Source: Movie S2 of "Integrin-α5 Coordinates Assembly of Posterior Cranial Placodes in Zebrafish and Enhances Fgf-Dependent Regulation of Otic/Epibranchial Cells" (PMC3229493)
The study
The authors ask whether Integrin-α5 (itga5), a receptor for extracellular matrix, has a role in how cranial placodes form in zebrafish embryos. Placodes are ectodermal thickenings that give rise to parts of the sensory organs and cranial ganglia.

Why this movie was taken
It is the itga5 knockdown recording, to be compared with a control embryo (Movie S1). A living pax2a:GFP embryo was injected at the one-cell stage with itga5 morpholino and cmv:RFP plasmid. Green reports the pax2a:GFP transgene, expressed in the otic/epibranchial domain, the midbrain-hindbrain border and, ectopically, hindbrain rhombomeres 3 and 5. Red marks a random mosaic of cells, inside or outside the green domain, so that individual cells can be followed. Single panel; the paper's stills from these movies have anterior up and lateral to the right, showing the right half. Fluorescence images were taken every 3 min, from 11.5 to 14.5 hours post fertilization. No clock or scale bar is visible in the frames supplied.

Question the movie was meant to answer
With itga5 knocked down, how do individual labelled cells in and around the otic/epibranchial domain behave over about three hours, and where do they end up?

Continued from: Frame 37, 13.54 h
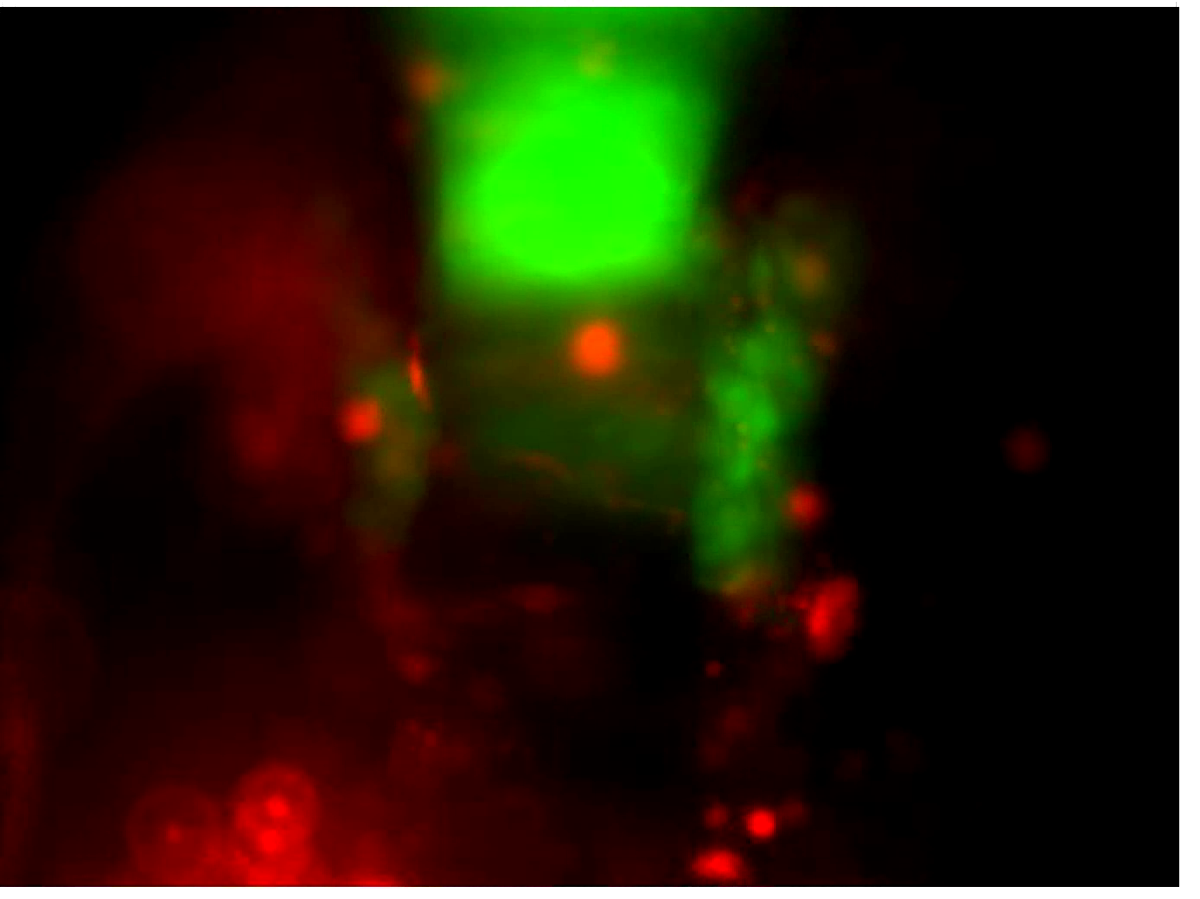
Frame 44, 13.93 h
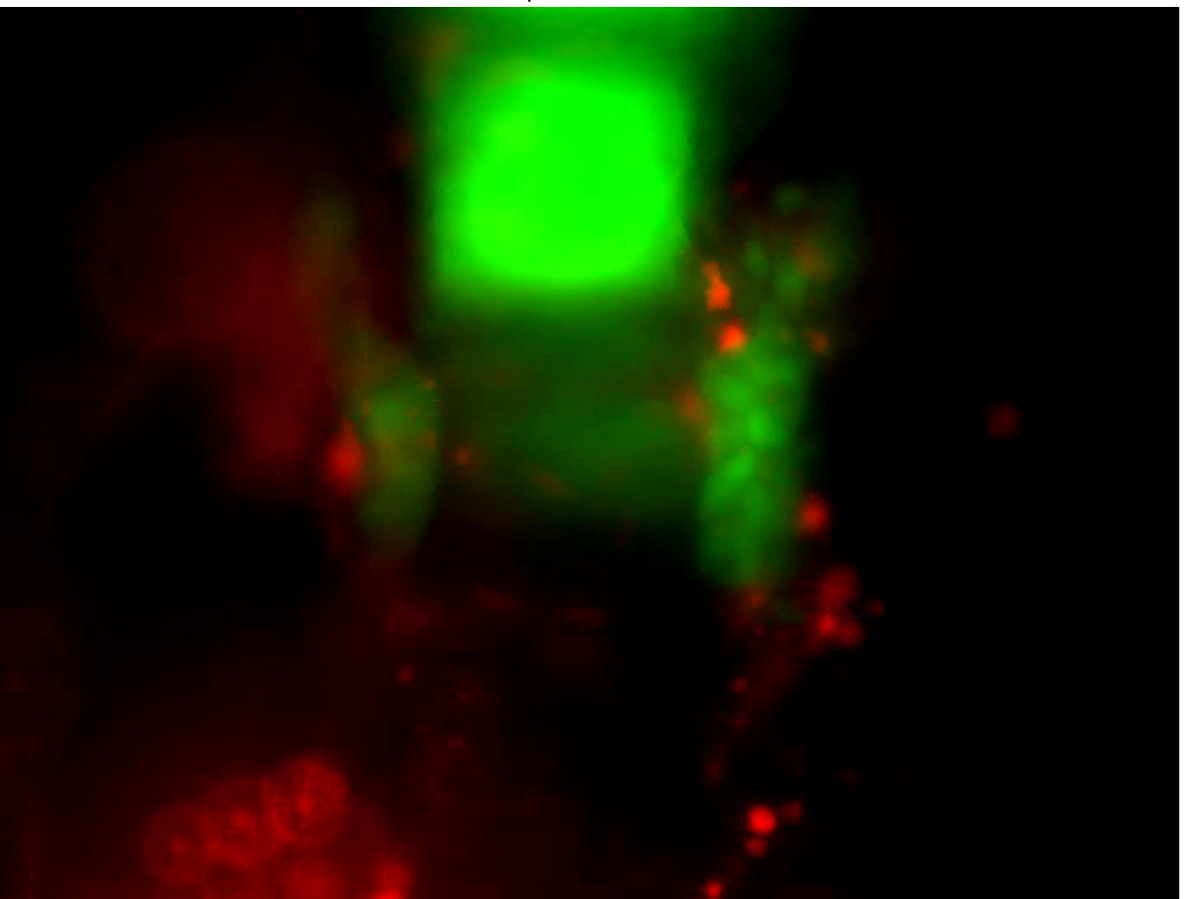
A labelled cell in or over the hindbrain is the most mobile actor here. The long-tracked midline RFP body blurs, then an RFP streak runs sideways to the right domain's hindbrain-facing edge, probably the same cell; it crosses about three cell diameters in some 10 min after two hours near the midline. There it turns forward along the boundary, stretches into a bent strand and ends as two bright pieces, with a dim patch behind. This could be a neural progenitor elongating laterally, a crawling cell, or a cell breaking into pieces. A crawling cell would mean that knockdown has not abolished fast movement, though such a cell need not be placodal.

The labelled lateral cells are now letting go of the domains. On the opposite side, the RFP cell that overlapped the lateral edge extends toward the domain, then rounds up farther back and more laterally, clear of it. On the right, where the domain holds its width, the posterior-lateral neighbour begins to draw away from the boundary it had touched, still GFP-negative. Contact without entry, then withdrawal, suggests weak adhesion to the domain, though neither reading of the cause is shown.

The GFP-negative cluster breaks into smaller bodies and shifts slightly laterally, consistent with scattering or death. The far lateral cell drifts forward, and gains only a little medially once the hindbrain's own shift is allowed for.

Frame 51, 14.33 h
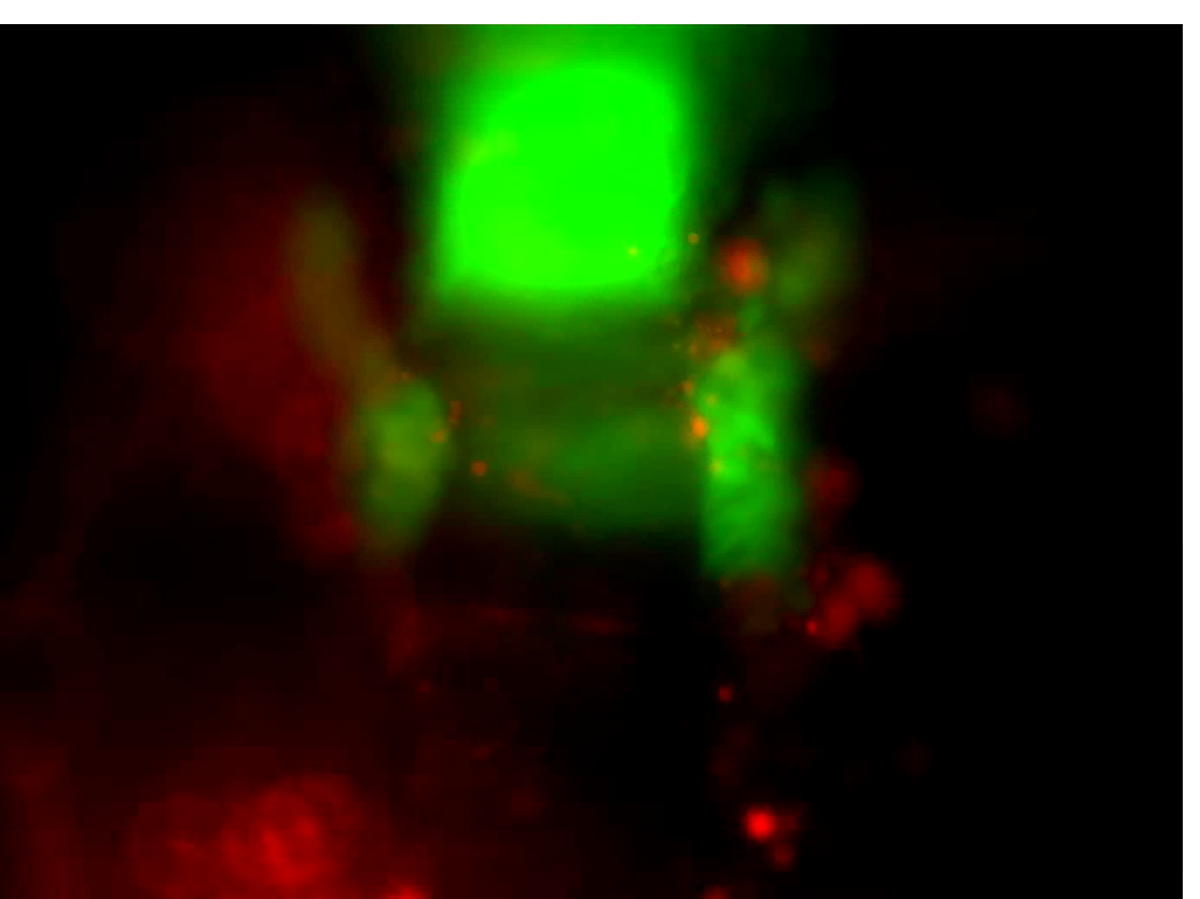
RFP-positive bodies between the hindbrain and the right otic/epibranchial domain are moving independently, while the domain holds its width. The foremost piece of the earlier strand moves forward beside rhombomere 3 within minutes, rounds up, then almost stops. Its partner stays at the domain's anterior end and blurs. The dim patch behind becomes a compact body that extends toward the hindbrain. It then disappears as a smaller RFP spot, overlapping GFP, appears at the domain's edge, possibly by retraction or refocusing. These could be motile cells, perhaps neural crest, or large fragments; none visibly integrates into the domain.

Laterally, the posterior-lateral cell shifts forward but separates slightly from the boundary, and the posterior cluster spreads laterally, still GFP-negative. The cluster now resolves into rounded, cell-sized bodies, weakening my suggestion that it was dying. Neighbours near the domain are thus mobile without being recruited, perhaps through poor guidance or adhesion under knockdown, but the control must decide. Defocus of lateral cells leaves the opposite-side RFP cell's fate unresolved.

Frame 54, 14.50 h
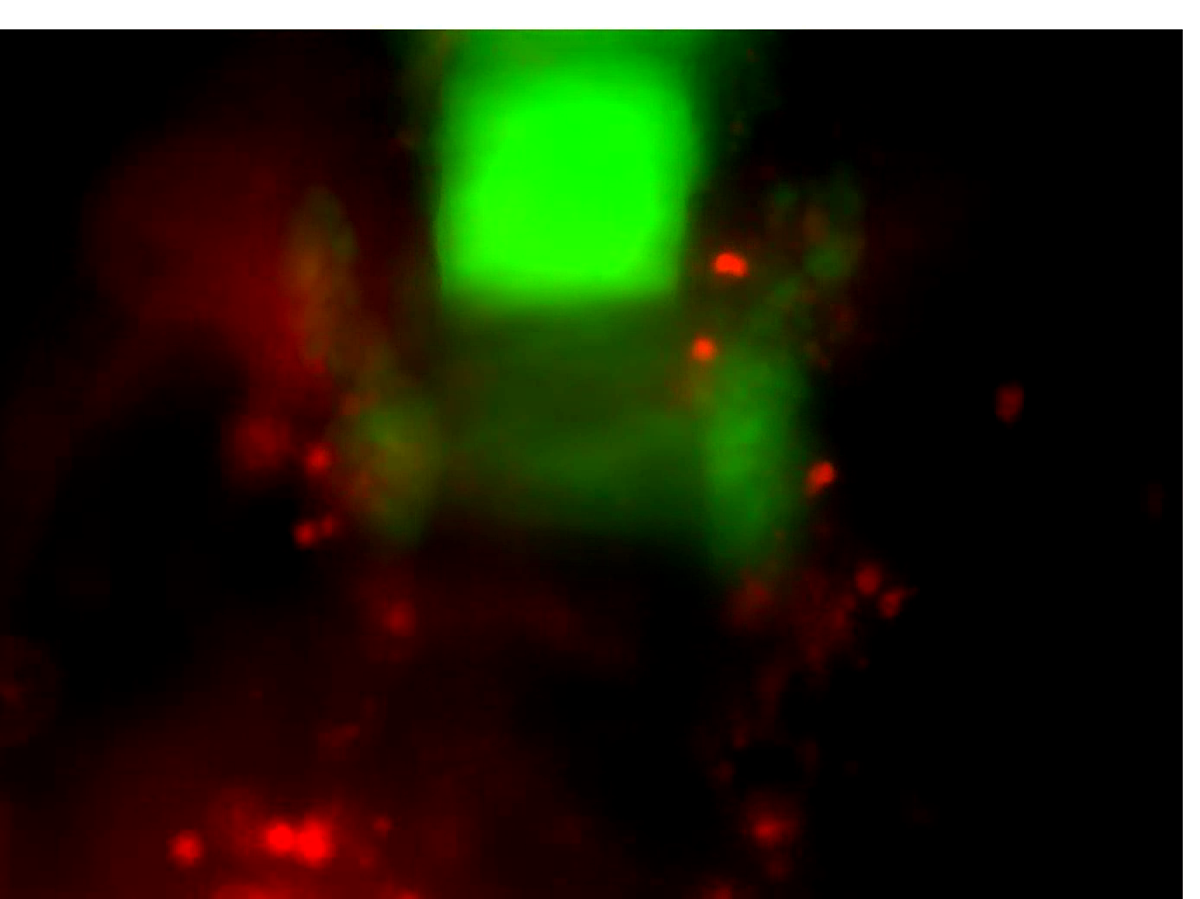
By the end of the recording, itga5-knockdown cells can still change shape, but none of the lateral cells visibly joins the otic/epibranchial domain here. The RFP spot at its hindbrain-facing edge quickly becomes a branched body, with one process toward the hindbrain and another forward along the domain. This favours a living, perhaps neural crest-like cell over a fragment, and the patch that vanished earlier may be the same cell. A blur stays there after an abrupt focus change, which also explains the fall in pax2a:GFP.

The new focus resolves separate GFP-positive cells with gaps anteriorly, so that end remains loosely packed. The posterior-lateral RFP cell has moved forward but stays GFP-negative and outside, its centre about one cell diameter from the boundary it had touched an hour earlier. The posterior cluster is spread out behind it, and the far lateral cell is still several cell diameters away. On the opposite side too, the rounded RFP cells lie lateral to the domain, including near where a labelled cell had earlier overlapped its edge.

Convergence thus brought cells to the domain, but none followed from outside clearly entered and stayed; of the marginal pair only small spots at the lateral edge can be traced. Poor adhesion, guidance or traction could explain this. In the control embryo, lateral labelled cells closed the same kind of gap and stayed embedded in the domain's margin.

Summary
In zebrafish generally, Fgf induces pax2a in ectoderm beside the hindbrain, and scattered cells converge into otic and epibranchial placodes. This ectoderm normally expresses itga5 (PMC479042), which could help cells grip or read fibronectin. In this knockdown embryo, the pax2a:GFP domain is present at 11.5 h as a loose strip, and its reporter rises by 12.6 h, so induction has occurred. From 11.5 to about 12.9 h, labelled lateral cells and the domain shift toward the hindbrain, largely keeping their order, as tissue-wide convergence would produce. Movement then nearly stalls: between 12.86 and 13.75 h the span across both domains shrinks by 2 to 3%, against about 17% in the control embryo. From about 13.5 h the posterior-lateral cell, which had touched the domain, draws away; the GFP-negative posterior cluster breaks up and spreads laterally; and the far lateral cell gains little ground. The domain's middle and posterior remain cohesive, while its anterior end is loose. RFP bodies beside the hindbrain still move and change shape late on, so motility itself is probably not abolished. Focus changes make GFP levels and compaction uncertain.

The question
Largely answered for these cells. They approach the domain (11.50 to 12.86 h), make contact at best, then linger or retreat without clear recruitment (13.93 and 14.50 h). The posterior-lateral cell ends about one cell diameter outside; the posterior cluster ends outside and scattered; the far lateral cell ends several diameters away; and the marginal pair stays at the lateral edge, later traceable only as small spots. On the opposite side, a cell that overlapped the domain's edge also leaves it. In the control, two labelled cells that started farther out closed the gap and stayed in the domain's margin. The neuroD:EGFP movies agree: control cells gather into compact clusters on each side, while knockdown cells remain more spread out. This fits impaired directional movement, entry or retention more than absent motility. Each condition is one embryo, the two may differ in stage, and zygotic itga5 mutants showed no overt otic defect (PMC479042), so attribution needs more embryos, rescue and tracks in depth.

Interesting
1. Labelled cells reach the domain and then let go on both sides (13.25 to 14.50 h). Failure to adhere or be retained may therefore matter as much as failure to steer. Confidence is moderate for the movement and low for the cause. In Xenopus, otic cells differ from neighbours in persistence rather than speed (PMC5155537). Confocal tracking of cell contacts, with normal cells transplanted into knockdown hosts and the reverse, would separate adhesion from guidance. The compact posterior and looser anterior part of each domain also appears in the control, so it is not a knockdown effect.

2. Bright RFP bodies appear between the hindbrain and right domain as the midline body is lost (by 13.93 h), then move and one branches. They may be neural crest, a displaced neural cell or fragments. In the control, strongly labelled hindbrain cells also break into many rounded bodies, so fragments are plausible and need not reflect the knockdown. Continuous z-stacks with a sox10 or foxd3 reporter and a death marker could decide.

3. Rhombomere 3 narrows by about 8% after 12.63 h, against about 16% in the control, just when lateral movement also stalls. Hindbrain and placodal convergence may share a tissue-wide brake, perhaps through fibronectin. Confidence is low because the GFP is saturated and stages may differ. Measuring hindbrain width in more embryos, and transplanting knockdown cells into normal hosts, would separate tissue-wide from cell-autonomous effects.

